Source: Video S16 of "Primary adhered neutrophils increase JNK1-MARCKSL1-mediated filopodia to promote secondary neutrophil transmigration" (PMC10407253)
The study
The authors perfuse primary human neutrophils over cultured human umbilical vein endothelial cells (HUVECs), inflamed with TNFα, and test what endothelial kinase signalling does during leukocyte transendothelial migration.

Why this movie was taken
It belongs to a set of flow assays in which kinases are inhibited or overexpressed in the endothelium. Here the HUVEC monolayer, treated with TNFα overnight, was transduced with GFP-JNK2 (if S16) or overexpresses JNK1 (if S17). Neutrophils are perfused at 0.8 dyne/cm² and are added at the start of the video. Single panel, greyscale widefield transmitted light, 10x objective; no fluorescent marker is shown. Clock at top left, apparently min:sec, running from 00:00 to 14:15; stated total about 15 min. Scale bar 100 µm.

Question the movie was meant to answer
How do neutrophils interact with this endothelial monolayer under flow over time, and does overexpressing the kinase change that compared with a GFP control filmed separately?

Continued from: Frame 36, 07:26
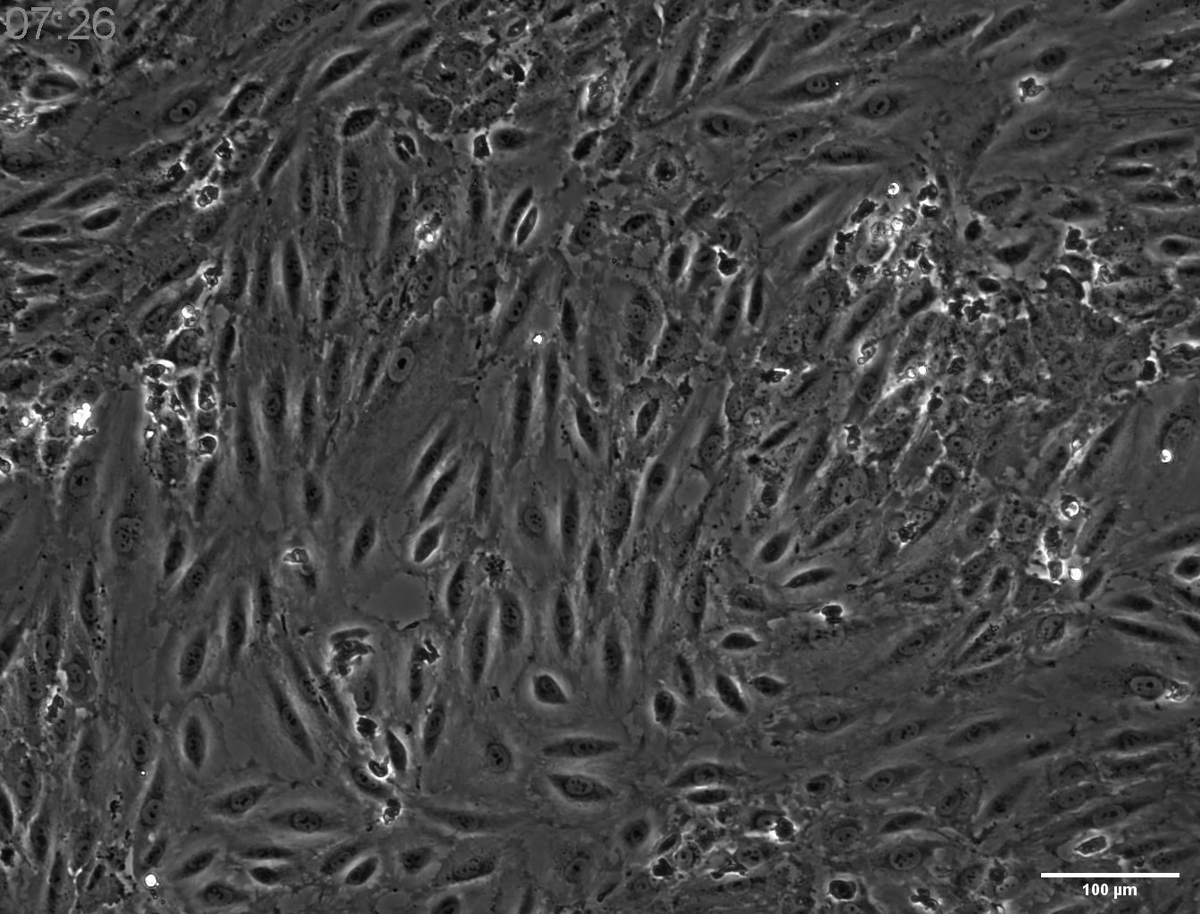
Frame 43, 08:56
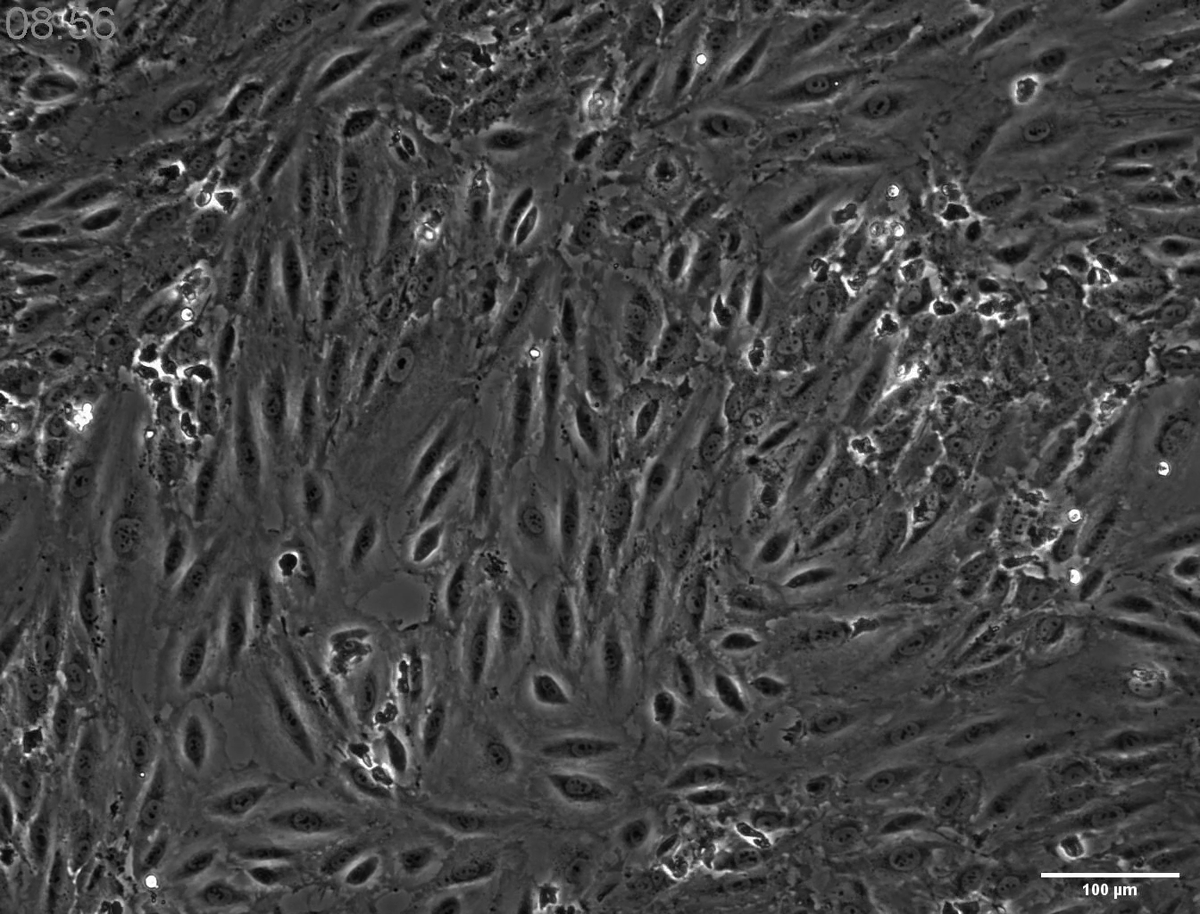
The neutrophils have largely shifted from crossing to migrating beneath the HUVECs, while a small surface remnant of about 8–10 round, bright bodies changes little. In the cluster near the granular body, bright-rimmed cells become dark and lobed by about 08:05, so a few late crossings may continue. The neutrophil in the sparser area that went dark and then pale again stays pale until 08:30 and is compact and very dark at 08:56. It has therefore darkened more than once, and this need not be a new crossing.

The cells already below now scatter. One dark neutrophil below the crowded patch travels about 15–20 µm and flattens. Another elongates beside a spindle-shaped HUVEC and moves roughly 35 µm, mostly between 07:52 and 08:30. Dark cells in a group at the edge of that patch spread apart, while two bright bodies beside them stay fixed. Actin-driven motility, sheltered from shear, probably explains this.

Those two bodies, and others still bright and round, may be poorly activated or dying; a neighbour's crossing shows that location alone need not prevent exit. One of the others creeps about 12 µm downstream without polarising, so shear is probably dragging a weakly held cell. A new round cell also rolls in from the upstream edge at 08:43. Pale margins surround some dark cells, but phase halos make endothelial lifting uncertain. I see no lasting gaps where cells crossed.

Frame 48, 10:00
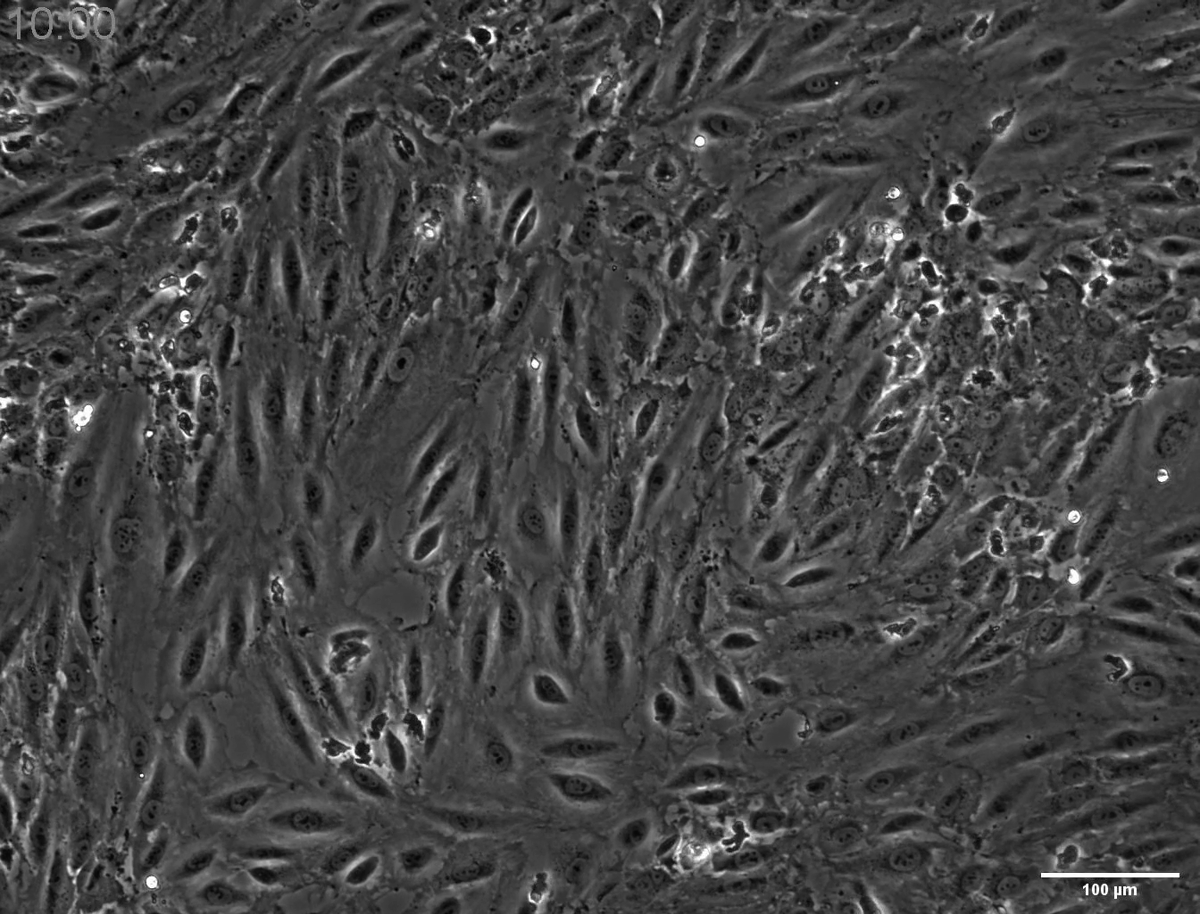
The neutrophils are now mostly migrating beneath the HUVECs, with a few possible late crossings, while about eight bright bodies remain on top. A granular disc spread over a HUVEC nucleus gives way to a dark, lobed neutrophil about 25 µm away, matching the earlier sequence of spreading before crossing. Another, bright-rimmed and rounded, elongates and dims while moving roughly 30 µm, so it is probably crawling and partway through.

Already-dark cells disperse: those near the granular body spread out, and a dark neutrophil in the sparser area narrows and moves about 20 µm. Actin-driven motility in the space below the sheet probably explains this. In the crowded patch, a bright mass opens into dark bodies with bright edges, perhaps HUVEC margins lifted by them, though phase halos look similar.

Capture has not quite ended. The round cell that came in from the upstream edge moves about 55 µm downstream between 08:56 and 09:09, roughly 4 µm/s, then stops and holds its place to 10:00. That fits slow rolling followed by firm arrest, but it stays round and bright for these 50 s and does not spread. The rest of the remnant stays nearly fixed. I see no clear lasting gap left by a crossing.

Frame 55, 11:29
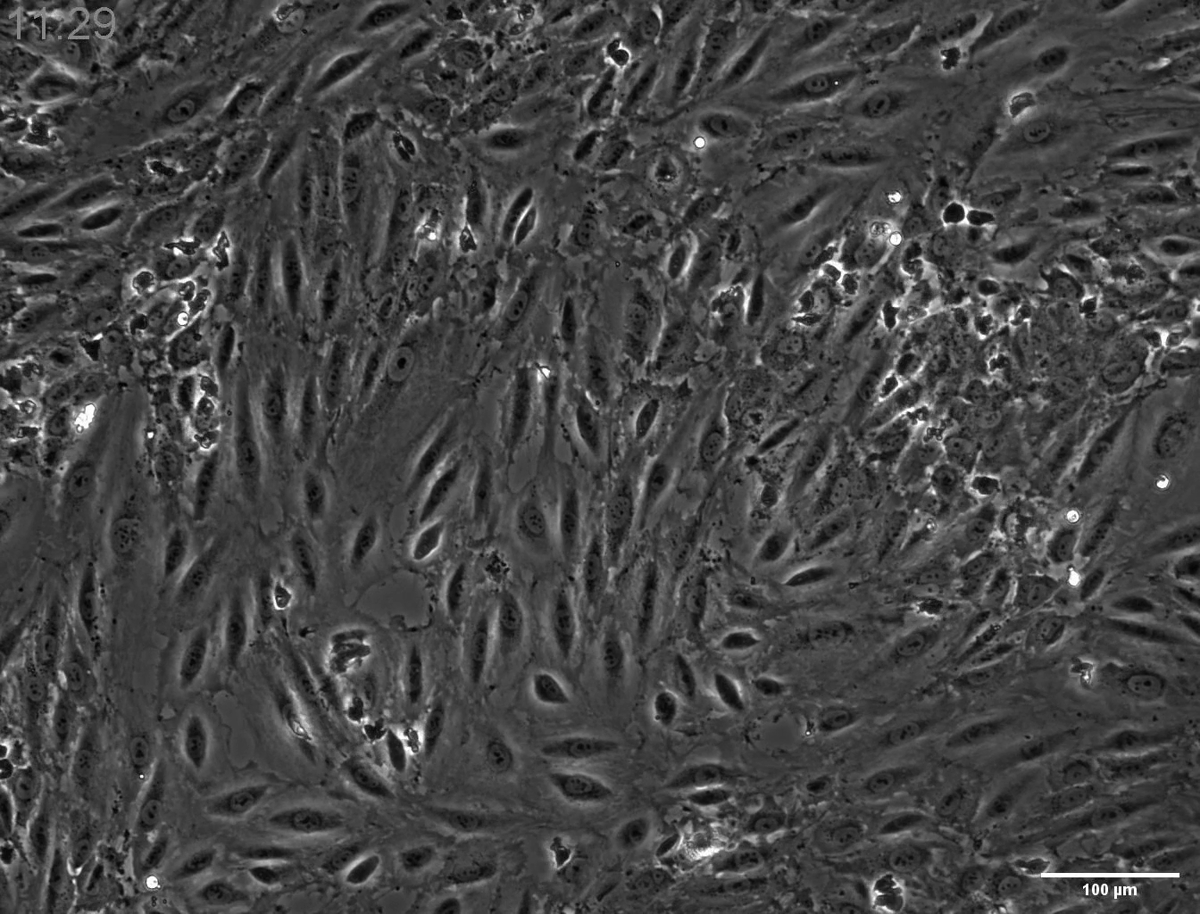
The neutrophils are now mainly dispersing beneath the HUVECs, with little further crossing, while the endothelium itself begins to open elsewhere. Between two spindle-shaped HUVECs in the open centre, small smooth areas visible at 10:00 have merged by 10:51 into one sharply edged patch about 35 µm long, which reaches about 45 µm by the end of this interval. It is probably a gap exposed as these cells retract or shorten, though a very thin lamella could look the same. No neutrophil is seen crossing there; one round, bright cell sits just upstream, so a link with transmigration is only a guess.

Below the crowded patch, two neutrophils move roughly 15–25 µm in nearly opposite directions, which a common shear cannot explain, so they are probably driven by actin. One is already dark in the group at 10:00, then becomes compact and lobed and flattens by 11:16, so this is a shape change rather than a crossing. The other goes from a curved, dark body to a smaller one with bright flecks. Brightness therefore also follows cell thickness and shape, and alone proves neither crossing nor return.

In the ruffled group beside the bright remnant, a dark neutrophil separates upstream of the rest and the bright margins fade. Neutrophils below may have been lifting the HUVEC edges there, though halos remain possible.

Capture is essentially over: one bright cell appears at 10:25 and is gone by 10:38. About eight bright, round bodies barely move.

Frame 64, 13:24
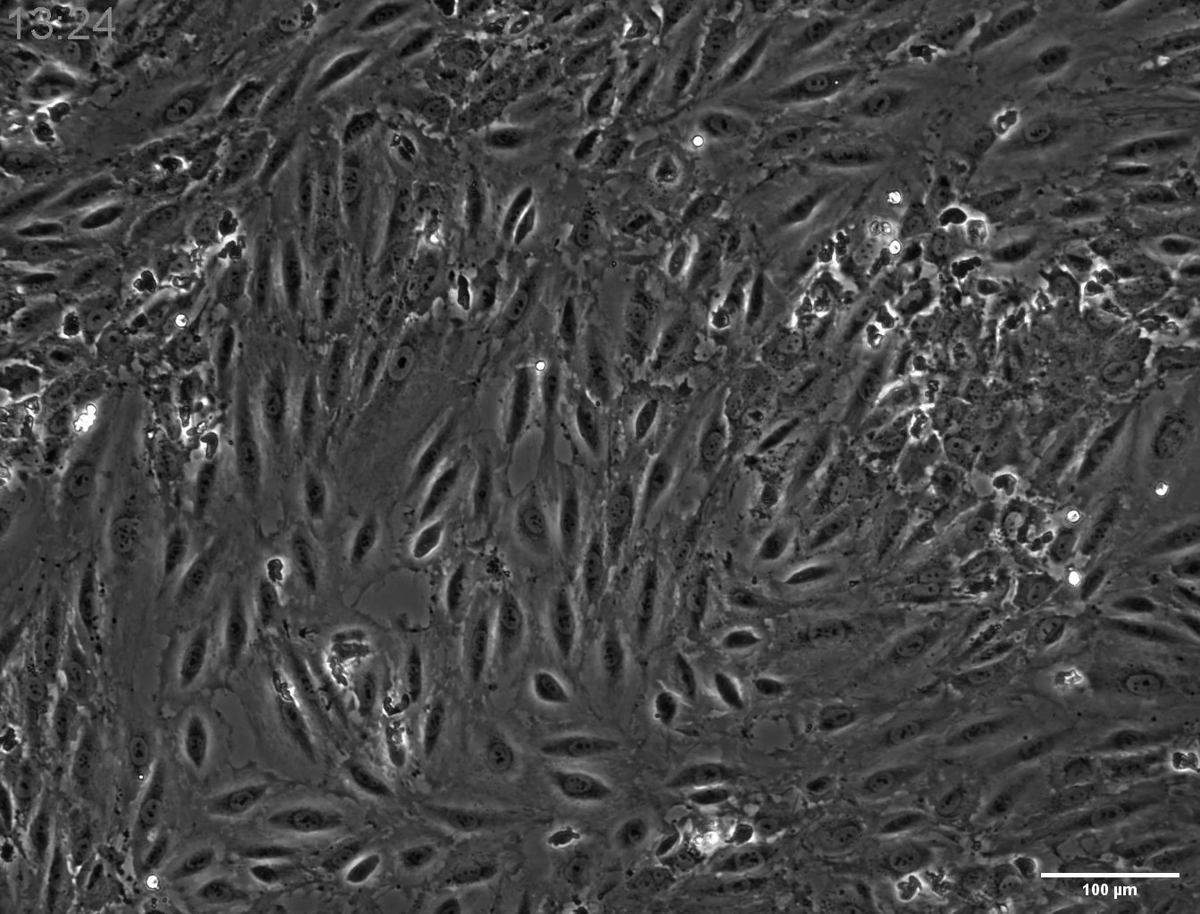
The system has settled into migration beneath the HUVECs: neutrophils keep changing shape and dispersing, with almost no capture and no certain new crossing. At the lower edge of the crowded patch, one dark neutrophil turns bright-rimmed and curved, then spreads dark again, advancing only about 15 µm. Another, below it, elongates among the HUVECs as it moves roughly 40 µm. This uneven progress probably reflects repeated actin protrusion and contraction in a tight space.

Near the lower edge of the field, a lobed, dark neutrophil becomes pale and rounded around 12:46, then dark again from 12:58 and elongated by 13:24. So brightness changes reversibly with thickness.

Bright margins in the patch shift with the dark cells, as lifted HUVEC edges or phase halos would. The bright, round remnant stays, two members creeping about 5 µm downstream. One in the open centre is not inert: it is drawn out and irregular around 12:33 and round again by 12:58.

The smooth gap between spindle cells in the open centre stays open, about 50 by 25 µm, and hardly grows further, and the older one nearby also persists. Neither lies among the migrating neutrophils, so the crowded sheet tolerates the traffic while a sparser part fails to close.

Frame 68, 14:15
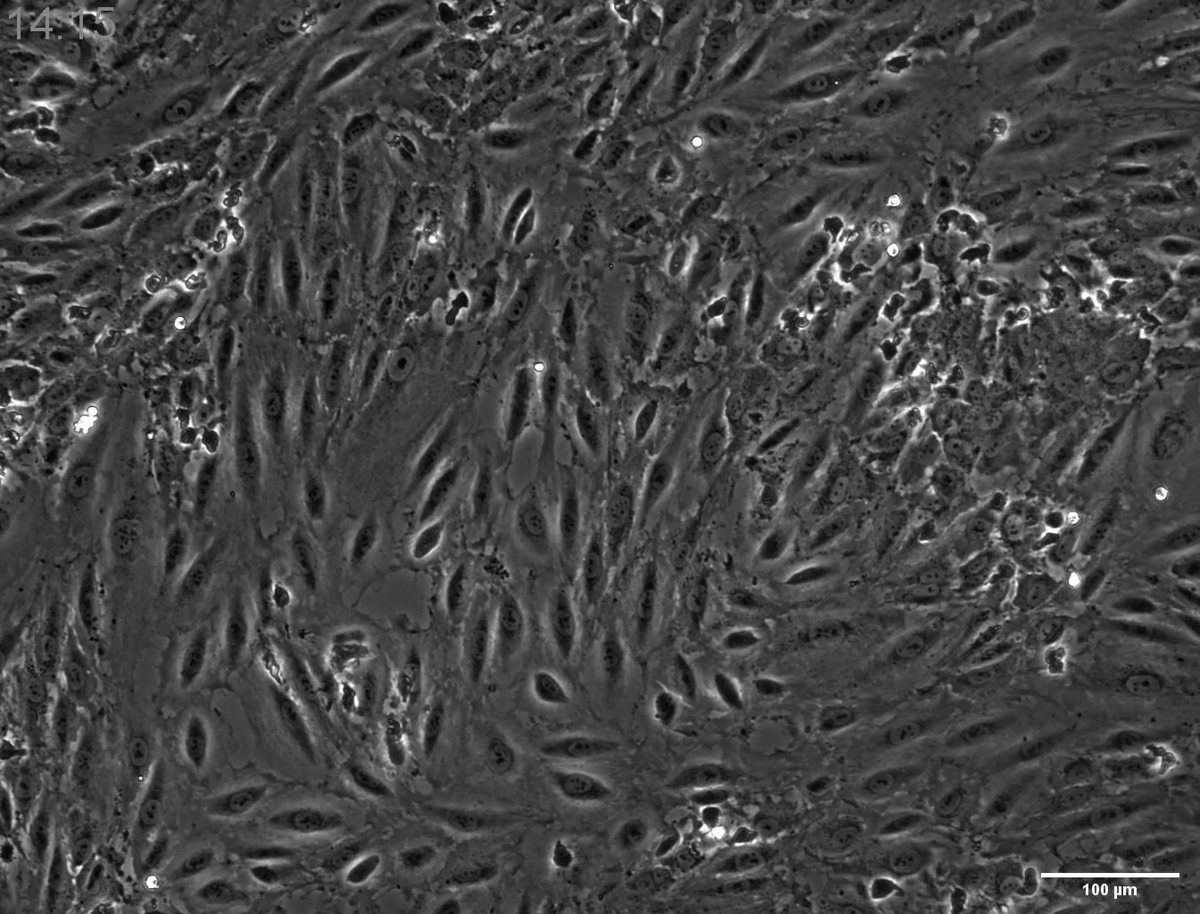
The neutrophils are still migrating beneath the HUVECs, with no new capture, and their changes in brightness run both ways. At the left edge of the crowded patch, a bright-ringed cell at 13:37 is dark by 14:02. A pale, granular neutrophil below the patch turns dark by 13:50 as it moves roughly 15–20 µm. Meanwhile, a dark cell above the patch becomes pale almost in place. These probably reflect rounding and flattening during actin-driven crawling, so I cannot count any as a definite crossing.

In the lower patch, a bright-rimmed neutrophil darkens as it slips about 13 µm toward a rounder HUVEC. Two compact, dark bodies appear near a bright remnant cell by 14:02, and one then flattens.

The bright remnant barely moves, despite neighbouring traffic, so most of those bodies are probably poorly activated or dying. The HUVEC sheet keeps its layout, and the two smooth gaps in the open centre remain open without clear further growth. This monolayer supported capture and crossing within minutes; whether extra JNK altered either needs the GFP control.

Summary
TNFα-inflamed HUVECs captured neutrophils from flow, and those that held on changed shape, crossed and then migrated beneath the sheet. Known mechanisms are selectin tethering, integrin–ICAM-1 arrest and actin-driven crawling; none of these molecules is visible here. The first neutrophils streaked past at 01:29. Held cells rose from about four at 01:42 to about 110 by 02:58–03:11, increasingly beside cells already held, while others slid or were lost to the stream. Retained cells became pointed or lobed from about 02:20. The first partly dark cells, probably starting to cross, came at 03:24, and by 03:37 some were almost wholly dark. By 04:40 many were turning from bright to dark and lobed nearly in place. Arrivals dwindled, and bright surface cells fell to roughly 50 at 04:40 and 10 at 07:26, through both crossing and detachment. Dark neutrophils then dispersed among the HUVECs until 14:15, sometimes in opposite directions, as active migration would predict. About eight bright bodies remained. The crowded sheet stayed intact, with no lasting hole traceable to a crossing, but in the open centre one gap present from the start widened and a second opened around 10:00–10:51.

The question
The movie partly answers it. It clearly shows how neutrophils interact with this endothelium: capture and reversible arrest (01:42–03:11), shape change and crawling (02:46–04:02), probable crossing (03:24–07:26), then mostly migration below (07:26–14:15). The exact number that crossed is unclear, because rounding and flattening also change phase brightness: one neutrophil went dark, pale and dark again between 06:23 and 08:56. Some cells that vanished probably detached.

It does not show whether kinase overexpression matters. There is no control, no GFP signal to show which HUVECs carry the construct, and the file could be JNK2 or JNK1. Two neighbouring films of the set, whose conditions are not shown in the frames, run through the same sequence with peak bright counts near 80 and 160, so this film's 110 cannot be read as a kinase effect. A matched GFP control with equal neutrophil input is needed.

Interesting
1. Neutrophils land widely at 02:46, yet by 14:15 they concentrate in crowded HUVEC areas, and the open centre is nearly empty. At 02:58 about 70% of new cells sat within 25 µm of one already held, three times the chance level. Crowded endothelium may offer more junctions, adhesion molecules or shelter from shear; ICAM-1-rich cells and junctional membrane flaps are known hotspots (PMC10503216, PMC8437435). The pattern is fairly clear, the cause is not. Test: track each cell's fate, then stain ICAM-1, E-selectin and VE-cadherin in the same field.

2. A few round, bright bodies persist while neighbours cross. They differ: some stay fixed, some creep downstream (one about 30 µm from 07:26 to 14:15), one rolled in at 08:43, arrested at 09:09 and stayed round to the end, and one briefly elongated around 12:33. Some are therefore weakly held or poorly activated rather than dead; others may be dying cells or pre-existing debris. Test: label neutrophils beforehand, with viability and active-β2-integrin probes.

3. The gap present from the start grew from about 40 by 30 µm to 57 by 42 µm, mostly before 06:10, and a crawling neutrophil detached from it at 04:15. The second opened between spindle cells and reached about 50 by 25 µm. That smooth areas grew is clear; whether they are bare substrate or thin lamellae, and whether neutrophils, flow or the construct caused them, is not. Test: image VE-cadherin and membrane live, with and without neutrophils.

